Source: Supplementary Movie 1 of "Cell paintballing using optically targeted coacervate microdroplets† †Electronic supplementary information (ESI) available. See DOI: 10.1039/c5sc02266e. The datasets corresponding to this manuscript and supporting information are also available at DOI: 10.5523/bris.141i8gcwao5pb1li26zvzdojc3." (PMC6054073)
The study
The authors make coacervate microdroplets, membrane-free droplets typically 2–3 µm across, from ATP and the cationic polymer PDDA. They load them with protein, DNA or dye, and use a holographic optical tweezer (1064 nm laser) to move them towards chosen places on living cells.

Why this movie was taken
To film trapped droplets being moved towards a living, adherent human mesenchymal stem cell from bone marrow, in minimal medium (HEPES buffer with calcium chloride). In Movie 1 the droplets are loaded with eGFP. This is a single-panel, greyscale bright-field view (100× oil objective), so eGFP fluorescence is not shown. The purple/magenta circle marks the optical trap. A motorized stage is used to manoeuvre droplets relative to cells, so the cell and background may shift in the field. No clock or scale bar is visible; the paper gives a capture rate of about 400 Hz for videos, but the real time between these frames is not stated.

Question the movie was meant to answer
What happens to a trapped droplet, and to the cell, when the two are brought together?

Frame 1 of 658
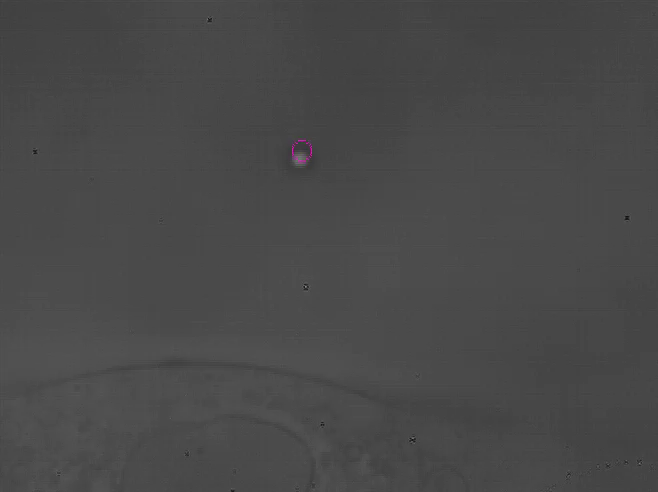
A human mesenchymal stem cell, alive and attached to its substrate, is about to meet a membrane-free droplet from outside. The cell's smooth, arched margin bounds a granular cytoplasm, probably rich in vesicles and other organelles, around a large rounded outline that is most likely the nucleus. Its plasma membrane, supported by cortical actin, normally decides what sticks and what enters, and mammalian cell surfaces carry negative charge on sialic acids and proteoglycans.

The droplet is a liquid coacervate: polycationic PDDA and anionic ATP condense together, concentrating polymer and, presumably here, eGFP, without a lipid skin. Being denser optically than the medium, it can be held by the laser. It now sits at the trap marker as a small, compact body, roughly ten of its own diameters from the cell margin, so the two are not yet in contact and the cell shows no sign of a response.

The test is what contact does. Positive charge at the droplet surface could bind it to the cell, after which it might stay as a bead, wet and spread along the membrane, merge or be taken up; it might also simply drift away. Bright-field can show adhesion and shape change, but not delivery of eGFP.

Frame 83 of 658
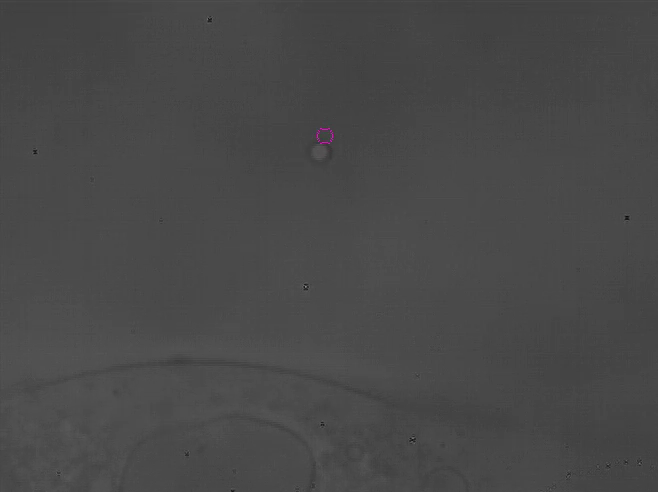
The droplet is still being positioned in the medium, and the cell has not yet been touched. When the trap marker first swung away, the droplet stayed behind. It then shifted sideways toward the relocated marker and coincided with it for a while, so the laser probably pulls it through its higher refractive index against the drag of the medium. It later settled about one diameter from the marker, so the marker is not an exact guide to where it is held.

The droplet changed from a bright spot to a paler disc with a dark rim as the marker shrank. The nuclear outline sharpened too, which suggests a change of depth or focus rather than swelling or dissolution. The droplet remains round, as expected when surface tension shapes a liquid.

The cell's margin kept its smooth arch across a gap of about eleven droplet diameters, with no visible protrusion or retraction, so adhesion remains untested.

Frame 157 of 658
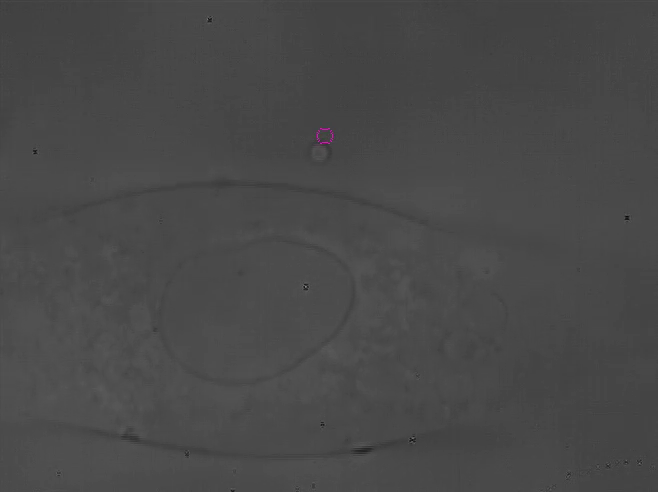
The cell is being carried up to a droplet that stays held in place. The margin, the nucleus and a round, vacuole-like body beside it all moved by the same amount, so the stage is bringing the cell in and the cell is not crawling or extending. The approach was fast mid-interval and slower near the end, leaving a gap of about one and a half droplet diameters. The droplet stayed in the same spot beside the marker while its surroundings moved, which strengthens the case that the laser is holding it against drag.

The cell now shows both arched margins and a complete, smooth oval nucleus, supporting the earlier identification. Granular cytoplasm, probably rich in vesicles and other organelles, lies at both ends of the nucleus. This spread, elongated shape fits an adherent stromal cell under cortical tension.

The facing margin neither bulges nor dimples, and the droplet stays round. Any charge attraction would be screened within nanometres in this buffer, so no pull is expected before contact.

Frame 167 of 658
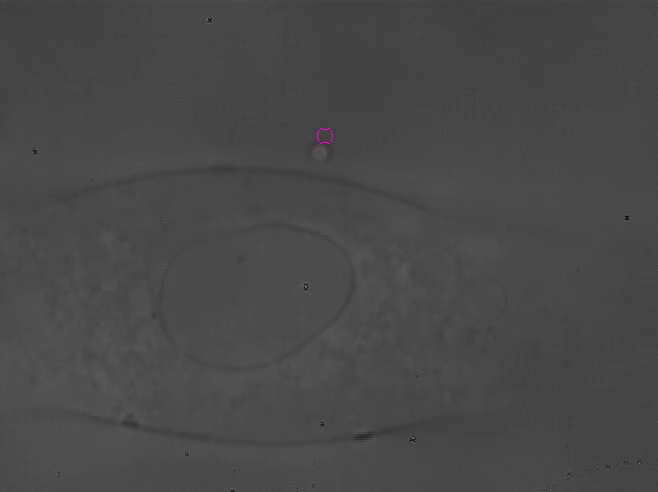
The cell is carried closer to the held droplet, but the two have still not met. The facing margin, nucleus, far margin and vacuole-like body all advanced by about three-quarters of a droplet diameter, most of it early, so this is stage transport again and not a reaching movement by the cell. The gap has shrunk to just under one droplet diameter, probably about 2 µm given the usual droplet size. Mesenchymal stem cells carry a hyaluronan coat, and hydrated coats of about 2 to 4 µm have been reported around epithelial and cartilage cells (PMC7312511). Outer, negatively charged coat chains could therefore already reach the PDDA, although nothing here shows it.

The droplet kept its place and round outline as the cell neared, so flow pushed ahead of the cell is too weak to dislodge it from the trap. Its centre brightened slightly, perhaps from a small change in height. The cell margin stays smooth, with no ruffle or dimple. The view shows only sideways separation, so a height difference could still let droplet and cell overlap without touching.

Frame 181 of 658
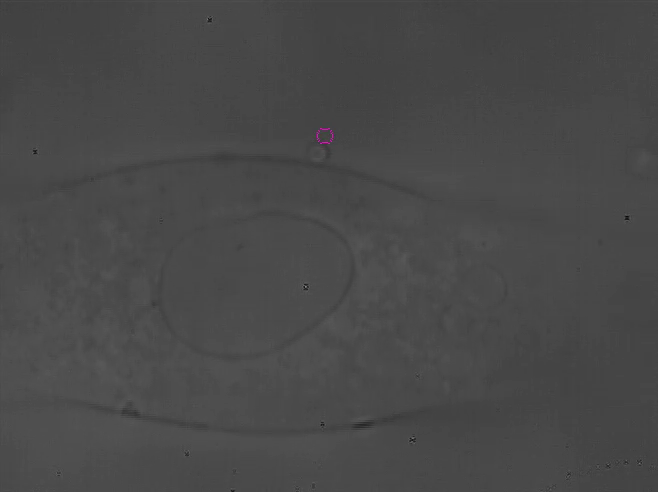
The droplet and the cell now meet, at least in side-to-side view. The stage carried the cell forward by about six-tenths of a droplet diameter, with both margins and the nucleus moving together, and the motion nearly stopped once the droplet's rim reached the dark line of the cell margin. The trapped droplet kept its position, so it was neither pushed back nor drawn in.

If their heights match, droplet PDDA can now bind negatively charged glycans on the cell surface. Nothing yet shows that it has: the droplet remains round, without a widening contact zone, and the margin neither dents nor wraps it. Wetting or uptake would require adhesion to overcome droplet surface tension or the resistance of membrane and cortex. The droplet's softer contrast could reflect a height change or overlapping cell-edge optics.

A blurred body also drifts in beyond the cell, independently of it, and is possibly another free droplet. Holding would be proved only if the droplet follows the cell away from the trap.

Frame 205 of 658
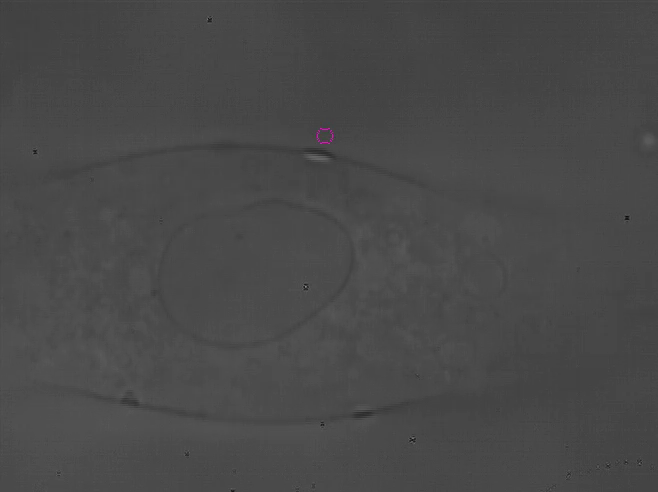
The droplet abruptly gives up its spherical shape and flattens onto the cell, the first strong sign of adhesion. The stage first pressed the cell about half a droplet diameter further toward it, while the droplet stayed round and overlapped the margin. Then, with the cell almost stationary, the bead became a thin lens, about one and a half times its former width and lying along the margin, within four frames.

This late, sudden change suggests wetting rather than simple squeezing. Probably the water film between them drained, PDDA bound anionic glycans, and adhesion outweighed surface tension in a droplet with no membrane to hold its shape. The lens could hold roughly the original volume, so spreading needs no loss into the cell. Whether it lies on, or partly beneath, the membrane cannot be resolved, and uptake is unproven.

The margin keeps its arch and the nucleus its shape, so the response is local. Similar dark patches, already present on the far margin, may be earlier spread droplets.

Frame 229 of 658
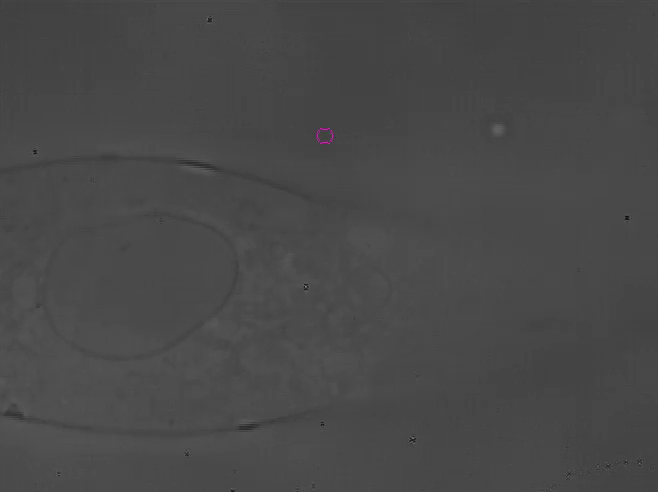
The droplet is now anchored to the cell, passing the holding test: as the stage carried the cell away, the flattened lens left with it and ended about six original droplet diameters from the trap. The lens moved almost in step with the nucleus and the far-margin patch, so adhesion now outweighs any remaining optical hold.

Before that departure, with the cell nearly still, the lens kept lengthening and thinning along the margin. It is now roughly a third longer than at frame 205. Spreading that began before the pull cannot be blamed on drag alone. Its fast start and slower continuation fit a viscous liquid wetting the surface, probably through many weak PDDA–glycan contacts. Spread liquid also gives the trap less to grip.

The margin shows no cup or ruffle, so active engulfment is not evident, and eGFP entry remains untested. The blurred body ahead sharpened and shifted relative to the cell, so it is suspended, possibly another free droplet.

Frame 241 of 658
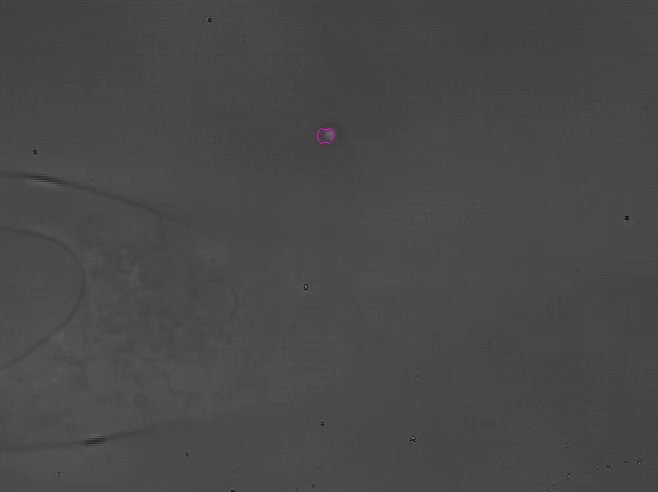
The spread droplet stays bonded to the cell while a second suspended body, probably another coacervate, reaches the trap. The stage carries the cell away steadily, and the lens keeps pace with the nucleus and the far-margin patch without peeling, beading up or obviously spreading further. Many PDDA–glycan contacts probably resist the flow together, and a flat film also presents little drag. Neither the margin nor the nucleus changes shape, so the cell shows no rounding or retraction; uptake remains untested.

The second body stays round, consistent with a liquid droplet that has not met a wettable surface. Most of its travel matches the stage motion, because the medium moves with the cell. Nearer the marker it moves a little faster than the cell, and at the end it shifts back toward the trap centre, against the stage's sideways drift. That suggests the laser is beginning to capture it, though only staying put while the cell moves on would prove it.

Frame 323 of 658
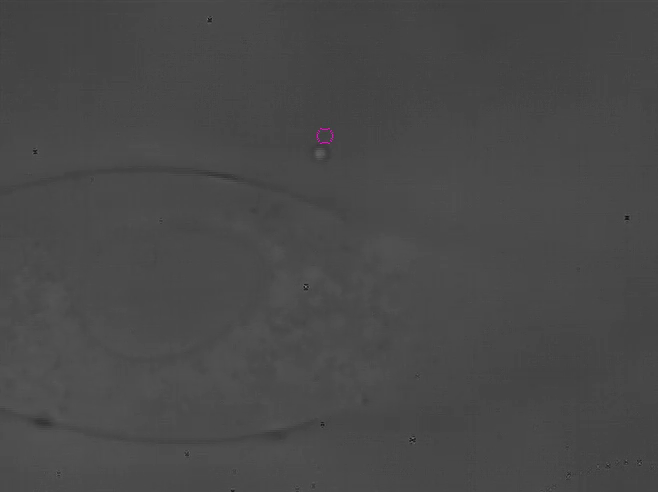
A second droplet is now trapped, while the first stays on the cell as a spread film. The new body hovers at the marker, then settles about one diameter from it, the same offset at which the first droplet was held. It stays there while the reversing stage carries the cell roughly ten droplet diameters alongside it, so it passes the capture test: optical force now outweighs drag. It stays round, with a dark rim and pale centre like the first, which fits another coacervate. Being held round in the same trap also suggests that cell contact, rather than the laser, flattened the first.

The lens travels with the nucleus and far-margin patch and does not peel or bead up when the flow reverses. Its length is similar, so spreading has probably slowed, perhaps near a wetting balance. The nucleus and vacuole-like body fade together as the droplet sharpens, indicating refocusing rather than dissolution. The margin shows no ruffle or cup, and the new droplet remains about two and a half diameters away.

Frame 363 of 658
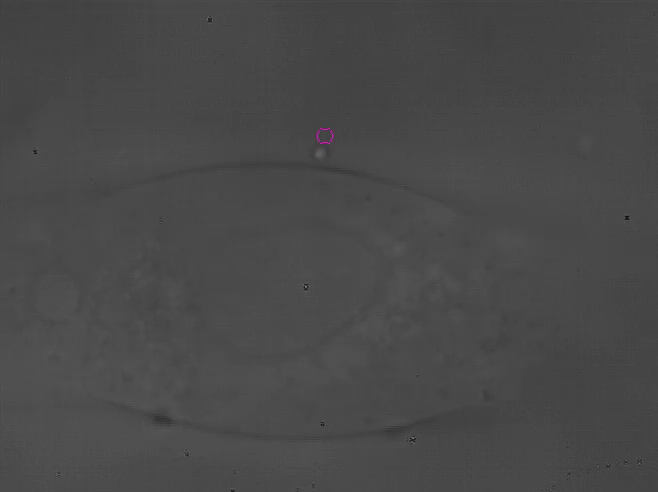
The second trapped droplet is now almost at the cell, close beside the first droplet's spread film, but has not visibly engaged. The gap narrowed from about two and a half droplet diameters to under half of one. The cell did not reach out: its nucleus, film and far-margin patch shifted together by about seven to eight diameters, quickly, then slowly, then quickly again. This stage movement, mostly parallel to the cell's long axis, brought the high part of the arched margin beneath the droplet, which stayed round and held against the flow.

The film still travels with the margin without beading up, so its adhesion persists, though its low contrast makes further spreading hard to judge. If the new droplet touches there, it may coalesce with the film, or wet bare membrane beside it through PDDA–glycan binding.

A round, vacuole-like body enters view at the end of the cell opposite to the one noted earlier. The earlier body stays faintly visible at its own end, out of focus, so the cell carries at least two such bodies and the new one has not formed during this approach; the stage has simply brought it into the field.

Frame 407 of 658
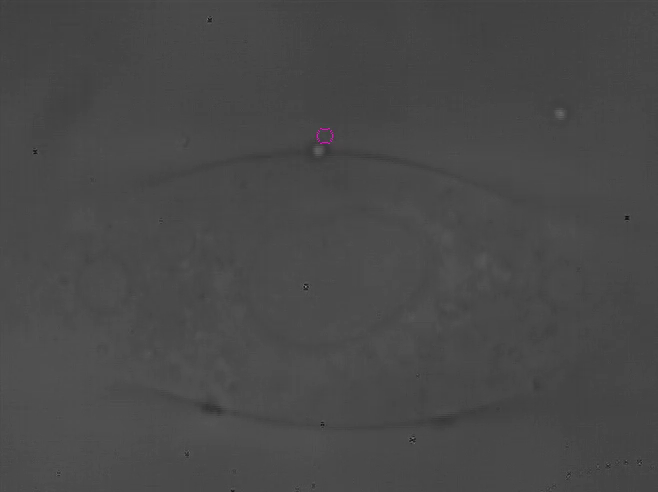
The second droplet now meets the cell margin, at least in side view, repeating the moment when the first droplet first reached it. The nucleus, both margins and the far-margin patch first slid together by about three droplet diameters along the cell's long axis. They then stopped sliding and rose about half a diameter toward the droplet, so the stage delivered the cell and the cell did not reach out.

The droplet overlaps the margin but stays round, with no widening contact zone, so wetting has not visibly begun. As the cell closed in, the droplet shifted slightly in the same direction, probably pushed against a compliant trap, which suggests the two are at the same height and pressing on each other. The first droplet also stayed round at contact and flattened only later, so a water film and the cell's sugar coat probably still separate PDDA from the membrane.

The slide has carried the first film away from the contact point. It remains a darker stretch of margin roughly four to five droplet diameters along the cell, so the droplet is not landing on it. Other small bodies, possibly free coacervates, drift independently of the cell, which remains smooth-edged and uninvolved.

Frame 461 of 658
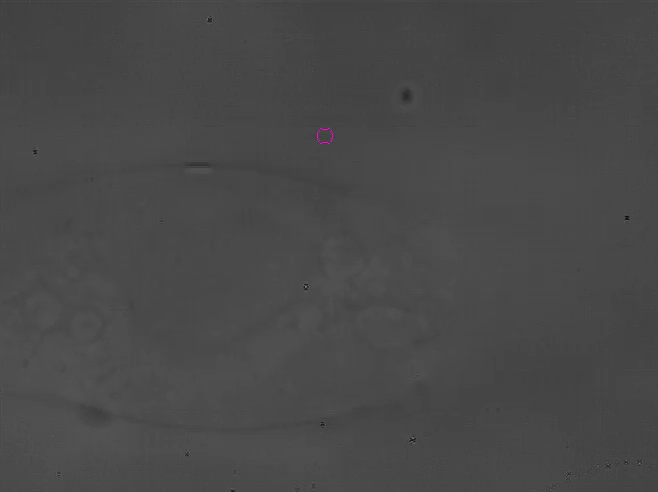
The second droplet now wets the cell and stays bound, repeating the first encounter. The stage pressed the margin slightly further against it while it stayed round. It then flattened into a lens along the margin with the cell almost still, lengthened quickly to nearly twice its original width, and slowed. Refocusing coincided with the flattening, but the continued lengthening supports real spreading. As before, a delay followed by rapid wetting suggests drainage of the water film, then PDDA–glycan binding strong enough to overcome surface tension.

The stage then carried the cell away, and the lens left the trap by about eight droplet diameters, in step with the far-margin patch, so adhesion outweighs any remaining optical hold. Until shortly before the refocusing, the first film still showed as a darker stretch of margin four to five droplet diameters from this landing site. The two films are therefore most likely separate, and the change of focus probably hides the first.

The margin forms no visible cup. The round bodies at the cell's ends probably appeared with the change of focus, as the nucleus faded, rather than forming in response. Uptake and eGFP delivery remain untested.

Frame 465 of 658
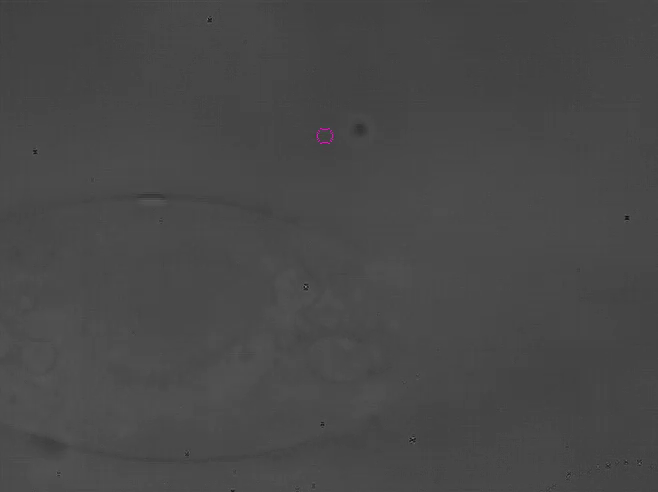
The second droplet's lens rides away with the cell, while another suspended body, probably a third coacervate, is brought toward the trap. The lens, far-margin patch and vesicle-like bodies in the cytoplasm all shifted together by about three and a half droplet diameters at a steady pace and are still moving, so this is stage transport of the whole cell. The lens kept roughly the same length and did not peel or bead up. Spreading is therefore no longer obvious, and the PDDA–glycan contacts proposed earlier remain sufficient against this flow.

The new body took almost the same path at the same pace as the cell, closing from nearly six diameters to about two from the trap marker. Medium moving with the stage explains that approach without optical pull, and capture is unproven until the body stays while the cell moves on. It remains roughly round, as expected of a liquid droplet touching nothing. The cell margin shows no ruffle or cup.

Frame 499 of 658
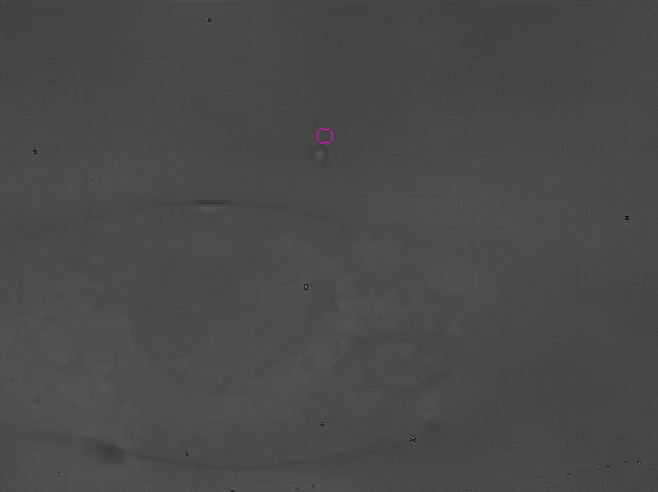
A third droplet is now captured by the laser while the second stays spread on the cell. At first the new body travelled with the cell, carried by the stage and its medium. The cell then paused, but the body moved on by about one and a half diameters and settled beside the marker, at the offset seen with the first two. Its centre turned from dark to bright while the cell's focus barely changed, so the trap probably also shifted its height. It then held still as the cell reversed and sped up past it by about four diameters, confirming that optical force outweighs drag. It remains round, as another coacervate would.

The attached lens moved with the far-margin patch and cytoplasmic vesicles through this reversal without peeling or beading, so adhesion still holds; any slight lengthening is uncertain. The lens is approaching the trap again, but the new droplet is about three diameters from the margin. The cell shows no ruffle, cup or retraction.

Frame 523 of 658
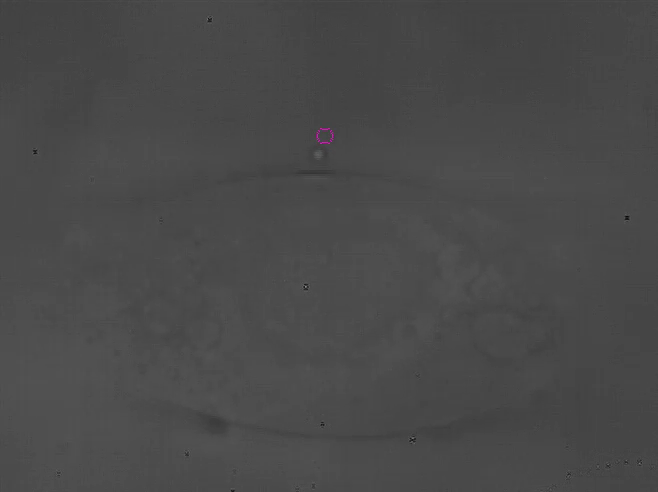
The third droplet is now poised over the second droplet's spread film, so the next contact will probably be coacervate against coacervate and not against bare membrane. The stage first carried the cell along its long axis by about six droplet diameters. Once the film lay beneath the droplet, that sliding stopped and the cell advanced about one and a half diameters toward it. The gap is now roughly half a diameter. Film and far-margin patch moved by the same amount, so the cell did not reach out, and the film is still firmly bonded at a similar length.

The trapped droplet stayed in place and round, so neither flow nor attraction visibly moved it. If the heights match and the water between them drains, two membrane-free liquids of the same composition could coalesce, unless adsorbed cell glycans or like surface charge delay it. Fusion should thicken or lengthen the existing film, while wetting beside it should add a second lens. The cell margin still shows no ruffle or cup.

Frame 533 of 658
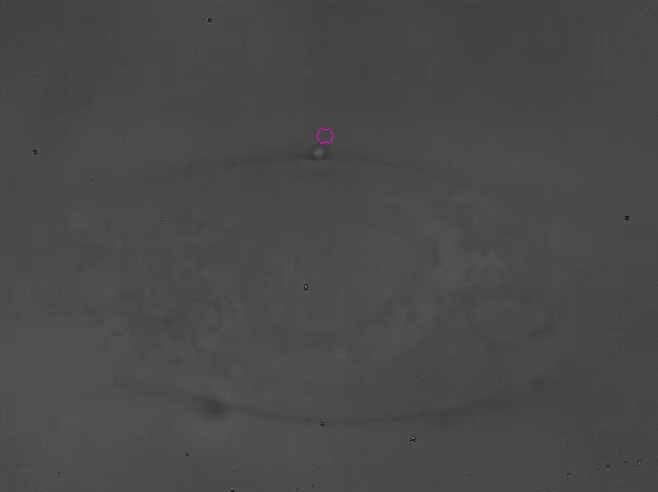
The third droplet now meets the second droplet's spread film, at least in side-to-side view, but the two liquids have not visibly fused. The stage brought the cell forward at a fairly steady pace by about one droplet diameter. The near margin, far margin and far-margin patch moved together, so the cell did not reach out. The droplet stayed almost where it was held, closed the remaining gap and now overlaps the film, part of which still shows as a dark streak at its base.

The droplet keeps its round outline and bright centre, and the film has not clearly thickened or lengthened. Trapped water, like surface charge or cell glycans coating the film probably still keep the two apart; a height difference could also let them overlap without touching. Both earlier droplets stayed round at first overlap too, so this pause does not rule out coalescence. The cell margin neither dents nor wraps the droplet.

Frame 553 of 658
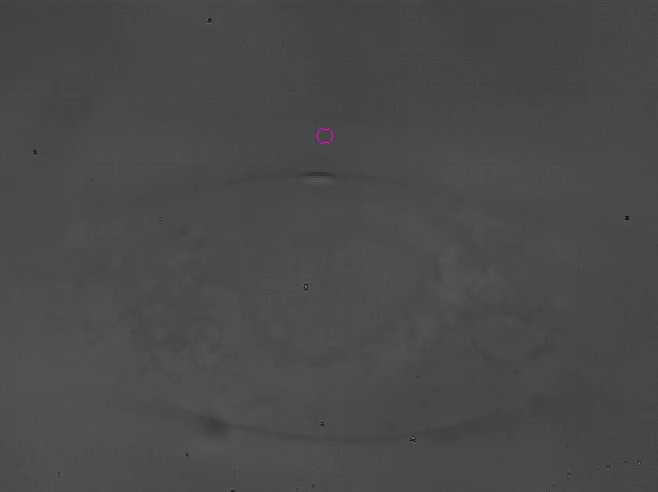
The third droplet has now given up its round shape and joined the cell-bound liquid, most likely by coalescing with the second droplet's film. Within about four frames of the last clear overlap the bead sank into the margin and was gone, replaced by a single lens where the film had lain, nearly twice the bead's width. The cell was pressed only about a third of a diameter further in as this happened, so squeezing alone is a weak explanation. The lens is about as long as the earlier film, but its contrast is roughly half as strong again at a similar focus, which fits the same patch of liquid having become thicker. Draining of the water between two membrane-free liquids would let surface tension merge them quickly. No second lens appears beside the film, which favours fusion over wetting bare membrane, but stacking along the line of view would also add contrast, so fusion remains unproven.

The stage then reversed, slowly and then faster, and the lens left the trap with the far-margin patch by about one and a half diameters without detaching, so the new material is anchored. The margin shows no cup or ruffle.

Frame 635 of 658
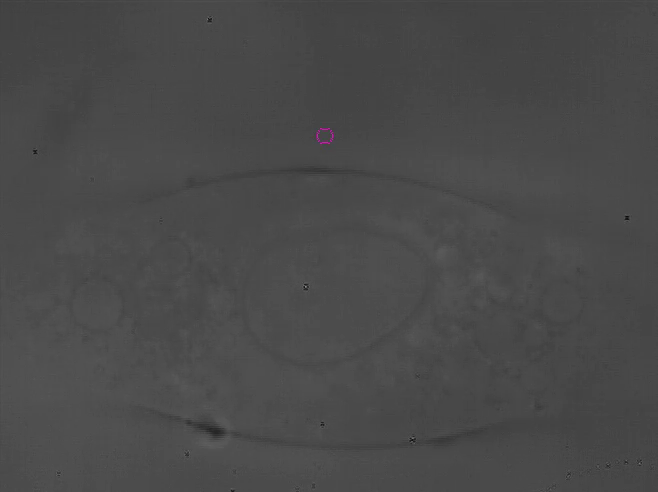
The merged coacervate first spreads a little further on the resting cell, and then the focus moves through the living cell. With the cell still and the focus unchanged up to about frame 577, the lens lengthened by about a fifth and lost a little contrast, as a viscous liquid would when creeping along the membrane while it thins.

After that, refocusing dominates. It passes slightly away from the nucleus and then towards it, and by about frame 608 the nuclear envelope is a complete, smooth oval and the far-margin patch is sharp. Vacuole-like bodies near one end fade while others appear, so these bodies probably lie at different heights and are not forming or vanishing. The lens shrinks to a faint, dark thickening of the margin, most of it during this refocusing. Fading is therefore not evidence of uptake, and no vesicle-like body is seen leaving it.

Both margins move outward with the refocus, as expected if the focal plane dropped toward the wider base of an adherent cell. A small dark bump now shows on the near margin, well away from the lens. That stretch was smooth at a comparable focus around frame 407, when a small body drifted just outside it, so a free particle has possibly stuck there. The arches and intact nucleus show no rounding or retraction, so the cell visibly tolerates its coating over this short view.

